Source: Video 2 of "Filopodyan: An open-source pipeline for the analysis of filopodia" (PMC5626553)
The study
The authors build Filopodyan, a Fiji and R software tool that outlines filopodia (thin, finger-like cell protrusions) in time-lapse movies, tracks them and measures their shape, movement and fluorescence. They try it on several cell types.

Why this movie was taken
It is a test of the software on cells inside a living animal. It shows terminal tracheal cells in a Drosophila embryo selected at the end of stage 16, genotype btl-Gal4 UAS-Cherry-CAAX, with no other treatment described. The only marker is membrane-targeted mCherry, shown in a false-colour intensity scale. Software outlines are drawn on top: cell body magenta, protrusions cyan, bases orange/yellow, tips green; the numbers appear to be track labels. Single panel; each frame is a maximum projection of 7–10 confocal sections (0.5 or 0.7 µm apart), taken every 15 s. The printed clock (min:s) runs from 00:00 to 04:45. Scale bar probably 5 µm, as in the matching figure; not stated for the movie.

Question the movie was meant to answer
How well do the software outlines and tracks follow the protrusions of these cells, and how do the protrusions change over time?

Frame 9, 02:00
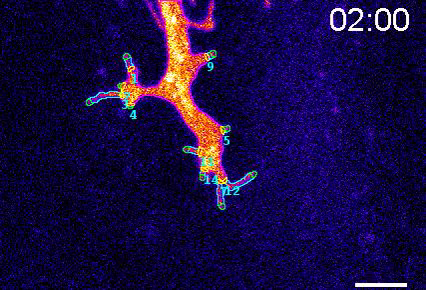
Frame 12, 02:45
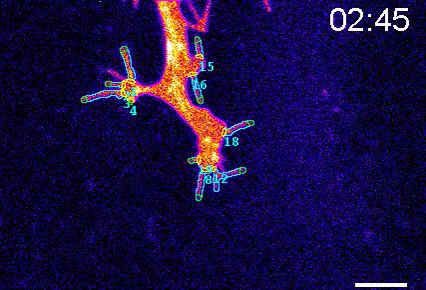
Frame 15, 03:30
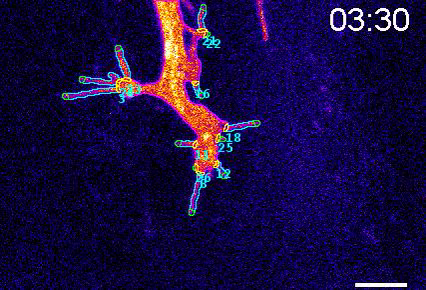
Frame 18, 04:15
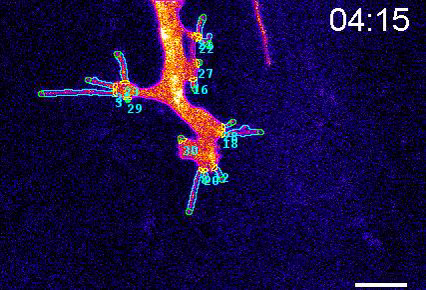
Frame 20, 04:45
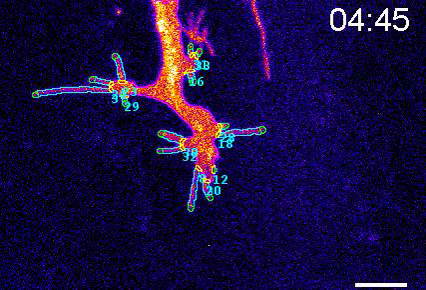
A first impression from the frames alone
Nearly constant-speed extension of one filopodium, then an abrupt stop. Seen: from about 03:00 to 04:15 the tip of 3 advances by a similar step in each 15 s interval (roughly 0.6-0.8 µm if the bar is 5 µm), then slows and nearly stops by 04:45. The same finger had shortened before 01:15 and paused around 02:15-02:45. Meanwhile the middle side-branch finger and the dim finger shrink. Inference: the regular steps look like sustained tip assembly rather than repeated stochastic gains and losses, and the stop could be a switch, a material limit or a physical contact. Guidance by a local FGF source is possible but untested.

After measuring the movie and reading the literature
One cell finger grows steadily, then halts
In a living fly embryo, one of seven thin fingers followed on a breathing-tube cell lengthened at a fairly even speed for a minute and a half, then did not move in the last 15 seconds of the movie, which looks like ordinary filopodium growth followed by a pause.

What cannot be tested comes first. The movie has a membrane marker only, is a projection, and ends 15 s after the halt. Tip assembly, contact, a material limit, a molecular switch and FGF guidance are therefore all unseen.

What is seen is one finger of a terminal tracheal cell. It shortened from 4.2 to 3.1 µm, regrew to 4.7 µm and paused around 02:15-02:45. From 03:00 to 04:30 its tip then advanced in six successive intervals by 0.59 to 0.86 µm, about 2.8 µm per minute, and a straight line fits with R2 0.998. The ramp appears with either tip measure and any drift correction, but the step variation ranges from 11 to 20%. "Fairly even" is right; "constant" is too strong. The finger does not slow from 04:15, and the halt is a single interval. The middle finger grew fast before it shrank.

Only 1 of 7 fingers followed in this cell made such a run. In Video 3, 0 of 16 automatic tracks passed the same test, though that test counts upward movement only and breaks where the software draws no tip. One finger followed by hand there advanced for eight intervals, more slowly and less evenly, then stalled and retracted.

Memoryless gains and losses fit poorly (p about 0.01 by shuffling, post hoc). Speeds here have memory, however, and in a simulation with correlation 0.5 such a run turns up in 30% of sets of seven fingers, or 10% with correlation 0.3. Against my reading, the evenness is rarer: under 1% in both tests made, though chosen after the fact and with the lower-variation tip measure. Tilting would need more depth than the imaged stack, but clipping at the stack edge keeps it open.

The source paper uses this cell only to show detection. In frog growth cones it defines persistence, links it to length, and plots long advances that flatten. One example stays put, advances for over a minute and retracts. Advance occurs with and without Ena or VASP enrichment, so neither can be assumed. The group's later paper images tracheal filopodia and models growth as fluctuations of tip regulators.

My reading is an ordinary persistent extension bout and a pause, about 80% likely. What remains new is one measured tracheal trace.

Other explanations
1) Memoryless random gains and losses: under 5%. For: none found. Against: a run of six has p=0.012 on shuffling tip 3's own steps and p=0.001 drawing from other fingers' steps; post hoc and uncorrected. This does not exclude stochastic growth with memory.
2) A distinct regulated constant-speed state with a switch-off: about 5%. For: R2 0.998 and the evenness tests; 1 of 7 fingers. Against: CV rises to 0.20 with other measures and 0 of 16 Video 3 tracks match; the stop is one interval.
3) A long finger tilting into the plane: about 4%. For: projection hides depth. Against: a rigid 8.8 µm finger would need 7.5 µm of depth at frame 13, above the 3.5-7 µm stack, and an accelerating rotation (59 to 0 degrees) to look linear. The stack edge could clip the tip, so it is not excluded.
4) Contact or a material limit as cause of the halt: cannot tell. For: it halts at maximum length. Against: no structure seen ahead of the tip, but neighbours are unlabelled.
5) FGF guidance: untested, no source labelled.
6) Software error: base track jumps at frames 13, 14, 19, but half-maximum tip positions give the same ramp; excluded for the tip.

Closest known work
Nearest: PMC5626553 (source, opened: checks and figures). Same: bouts of tip advance followed by stall or retraction, and persistence linked to length. Differs: Xenopus growth cones at 2 s; tracheal cells not quantified. PMC7980258 (opened in passages): embryonic tracheal filopodia with Ena or Scar at 15 s; tip proteins heterogeneous; growth velocities of cell-free structures and fly myotube filopodia follow a Laplace distribution, modelled by fluctuating tip regulators. No single tracheal growth trace in passages read. PMC6127725 (opened in passages): fly myotube filopodium lengths near exponential, read as stochastic actin incorporation. PMC5651867 (abstract only): multi-cycle elongation with Myosin X in other cells. Left as new: only one measured tracheal trace.

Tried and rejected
Drift or whole-branch movement as the cause (run persists with none, neck or trunk correction). Repeated frames (none). Wrong tip marks (half-maximum agrees). Wrong scale. Dimming: median shaft signal falls from 139 at frame 13 to 114 at frame 19 and is 128 at frame 20, with a clear tip edge throughout, so the halt is not loss of signal. My earlier wording that step spread is no larger than tip error: dropped, since the two tip measures imply about 0.05 µm per step. My earlier wording that the event recurs in Video 3: narrowed to a looser resemblance in one hand-followed finger. First automatic linking in Video 3 mixed tips; relaxed linking still uses only the upward component and may miss sideways fingers.

